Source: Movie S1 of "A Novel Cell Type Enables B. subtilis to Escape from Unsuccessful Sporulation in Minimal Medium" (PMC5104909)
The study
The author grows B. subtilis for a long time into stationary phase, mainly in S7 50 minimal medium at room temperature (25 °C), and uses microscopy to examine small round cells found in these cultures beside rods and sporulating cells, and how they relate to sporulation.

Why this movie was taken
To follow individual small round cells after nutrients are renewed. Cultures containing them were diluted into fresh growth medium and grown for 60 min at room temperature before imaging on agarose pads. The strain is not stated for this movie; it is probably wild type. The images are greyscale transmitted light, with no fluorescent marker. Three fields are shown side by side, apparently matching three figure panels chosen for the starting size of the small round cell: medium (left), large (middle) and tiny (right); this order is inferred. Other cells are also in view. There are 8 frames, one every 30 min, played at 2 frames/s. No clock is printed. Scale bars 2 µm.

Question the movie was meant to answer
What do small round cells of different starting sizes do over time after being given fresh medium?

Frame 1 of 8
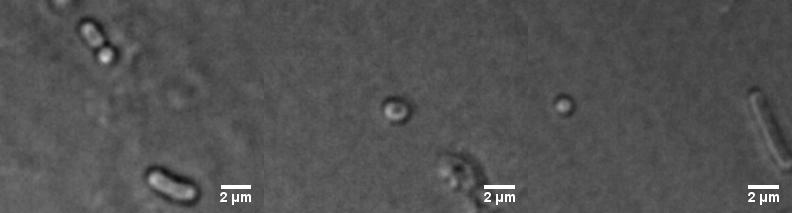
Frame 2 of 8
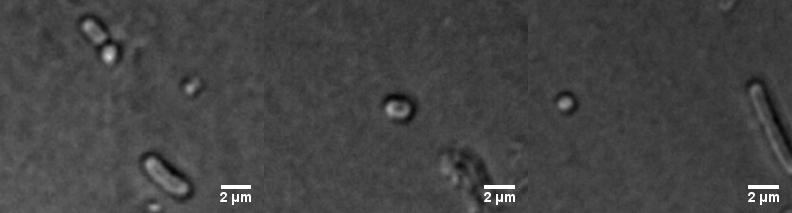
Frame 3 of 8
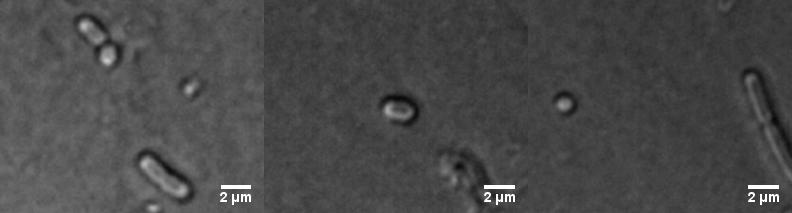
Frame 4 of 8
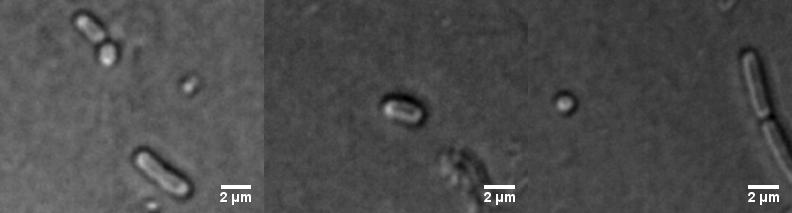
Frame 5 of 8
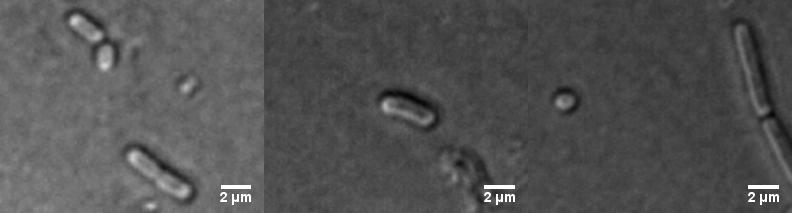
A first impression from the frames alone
Against rods in its own field, the medium round cell is not slow; only the smallest clearly lags. The notes read elongation rate as rising with starting size, but ordinary rods also grow at different rates in the different fields. By rough measurement on the sheets, the free rod in the left field lengthens about 2.3-fold over the movie and the touching rod slightly under 2-fold, while the medium round-derived cell lengthens about 3-fold. In the right field, the pole-ended daughter of the long rod lengthens by roughly three quarters in frames 3-5, while the smallest cell gains only about a quarter by frame 5. So the medium cell keeps up with or exceeds its local rods, and the smallest lags behind its local rod. Size may therefore set a threshold or lag rather than a graded rate, and much of the apparent large-versus-medium difference could come from local medium, oxygen or pad conditions. The largest cell has no healthy rod in its own field as a control.

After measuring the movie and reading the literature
Tiniest round cell starts late, then keeps pace
In one film with one round cell of each size, the medium cell grew no slower than the two rods beside it, and the tiniest cell started late and later matched the rod beside it, so part of the apparent effect of size may come from a late start and from comparing different recordings.

Small round B. subtilis cells, left over from sporulation that stopped early, return to rod shape when fed. The paper says bigger ones extend faster, but its counts are times to first division. The reader asked how the filmed cells compare with rods in their own fields.

The limits come first. There is one round cell of each size, three usable rods, one movie, and no way to test medium, oxygen or pad. Nothing here tests a rule for round cells.

The observation holds. By pole-to-pole length, the medium cell grew 2.86-fold, against 2.37 and 2.44 for the two rods beside it. It is not slower; whether it is faster is uncertain, since its ratio to those rods is 1.30 with a 95% range of 0.97-1.66 in frames 6-8. The tiny cell grew at about half the rate of its neighbouring rod in frames 3-5 (0.52, range 0.23-0.84), then matched it in frames 6-8 (1.14, 0.83-1.49). A delay of about 1.15 h followed by growth fits the tiny cell better than steady growth; the medium cell needs no delay. Inert spots stay constant in area. Some of the reader's numbers were off: the touching rod more than doubles, and the tiny cell gains about half, not a quarter, by frame 5.

The middle and right panels almost certainly come from one recording, because they jitter and brighten together, while the left panel does not. The right rod can therefore stand in as a control for the large cell, and the two grow alike in frames 3-5 (ratio 0.98). In that window the left rods grow at 0.41 of the right rod's rate. So the large-versus-medium contrast compares two recordings whose rods also differ.

Several results weaken the reader's interpretation. Within the shared recording the large cell outgrows the tiny one until frame 6. The later match comes partly because the large cell and rod slow down. The left-right rod difference fades by frames 6-8 (0.87, 0.75-1.02), which suits rods recovering at different times better than a lasting difference in medium. By area, the tiny cell is slow early rather than arrested. Timing is also imperfect, since Fig. 7B and C look one frame ahead of the movie (by eye).

The paper does not report rod-normalised growth. The general idea is known: in E. coli leaving stationary phase, smaller cells have longer lags and then grow similarly (PMC8858994). This is a modest caution about one sentence in the paper, and a possible new case of a known kind. The decisive test is many round cells of mixed size in one field.

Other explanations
1. True graded effect of size on rate, as the paper words it: about 30%. For: large exceeds tiny in the same recording through frame 6. Against: tiny equals medium in frames 3-5 and 6-8; medium is not slower than its rods; all three are at rod rate in frames 6-8.
2. Arithmetic of first division (not exclusive, about 60% that it contributes): a smaller cell needs more growth to reach a division length near 6 µm even at equal rate. The paper counts first-division times, which cannot separate size, lag and rate. Not tested here: only the large cell divided.
3. Left rods are slow because they are recovering cells, not because of the pad (about 45% as a contributor). The touching one is marked as a former mother cell in Fig. 7A; the free rod's history is unknown. The free rod's own lag fit (0.74 h, AICc gain only 1.9) and the vanishing difference by frames 6-8 favour this over a permanent medium or oxygen difference.
4. Uneven time steps (about 25% that it matters). The large cell jumps 3.46 to 6.19 µm between frames 5 and 6 (1.17/h), and Fig. 7B/C from 60 min on look one frame ahead of the movie while 7A matches (by eye). Absolute rates and left-versus-right comparisons could shift; ratios within a recording would not.
5. Edge, focus or brightness artefact: under 5%.

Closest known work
Nearest: PMC8858994 (opened). E. coli leaving long stationary phase: delayed cells are smaller on average than immediate growers, and once growing they follow similar acceleration trajectories, with hundreds of cells. Same: small size goes with lag, then a common course. Differs: E. coli rods in LB, damage/aggregate account. Left as new: only that a round cell from aborted sporulation (n=1) shows the same pattern beside a rod, and that the published sequences mix two recordings.
PMC11474046 (opened): Caulobacter's smaller swarmer daughter has a transient G1 growth slowdown. Same: slow start of a small daughter. Differs: normal cell cycle with nutrients.
PMC5754360 (opened): B. subtilis spore revival depends on history. Differs: true spores; no size-rate comparison in the passages read.
PMC5104909 (source, opened): size against first-division time.
PMC4822139 and PMC9241543 (not opened, seen): heterogeneous growth resumption and starvation lag.
No search returned rod-normalised growth of these cells.

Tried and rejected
Automatic ring segmentation broke cells apart. Bright-area tracking failed for the medium cell in frames 6-8, so it was not used for it. A missing frame between 5 and 6 was considered: the large cell jumps but the tiny cell does not (0.50 then 0.52/h), so not established. Lag fit for the large cell is uninformative: both models fit badly (rms 0.60 µm) because it slows late. Background steps alone do not separate recordings (left-middle r 0.80); jitter and the constant background ratio do. 'Medium faster than its rods' was dropped: the 95% ranges include 1. 'Tiny faster than medium' was dropped: rates are equal in frames 3-5 and 6-8.

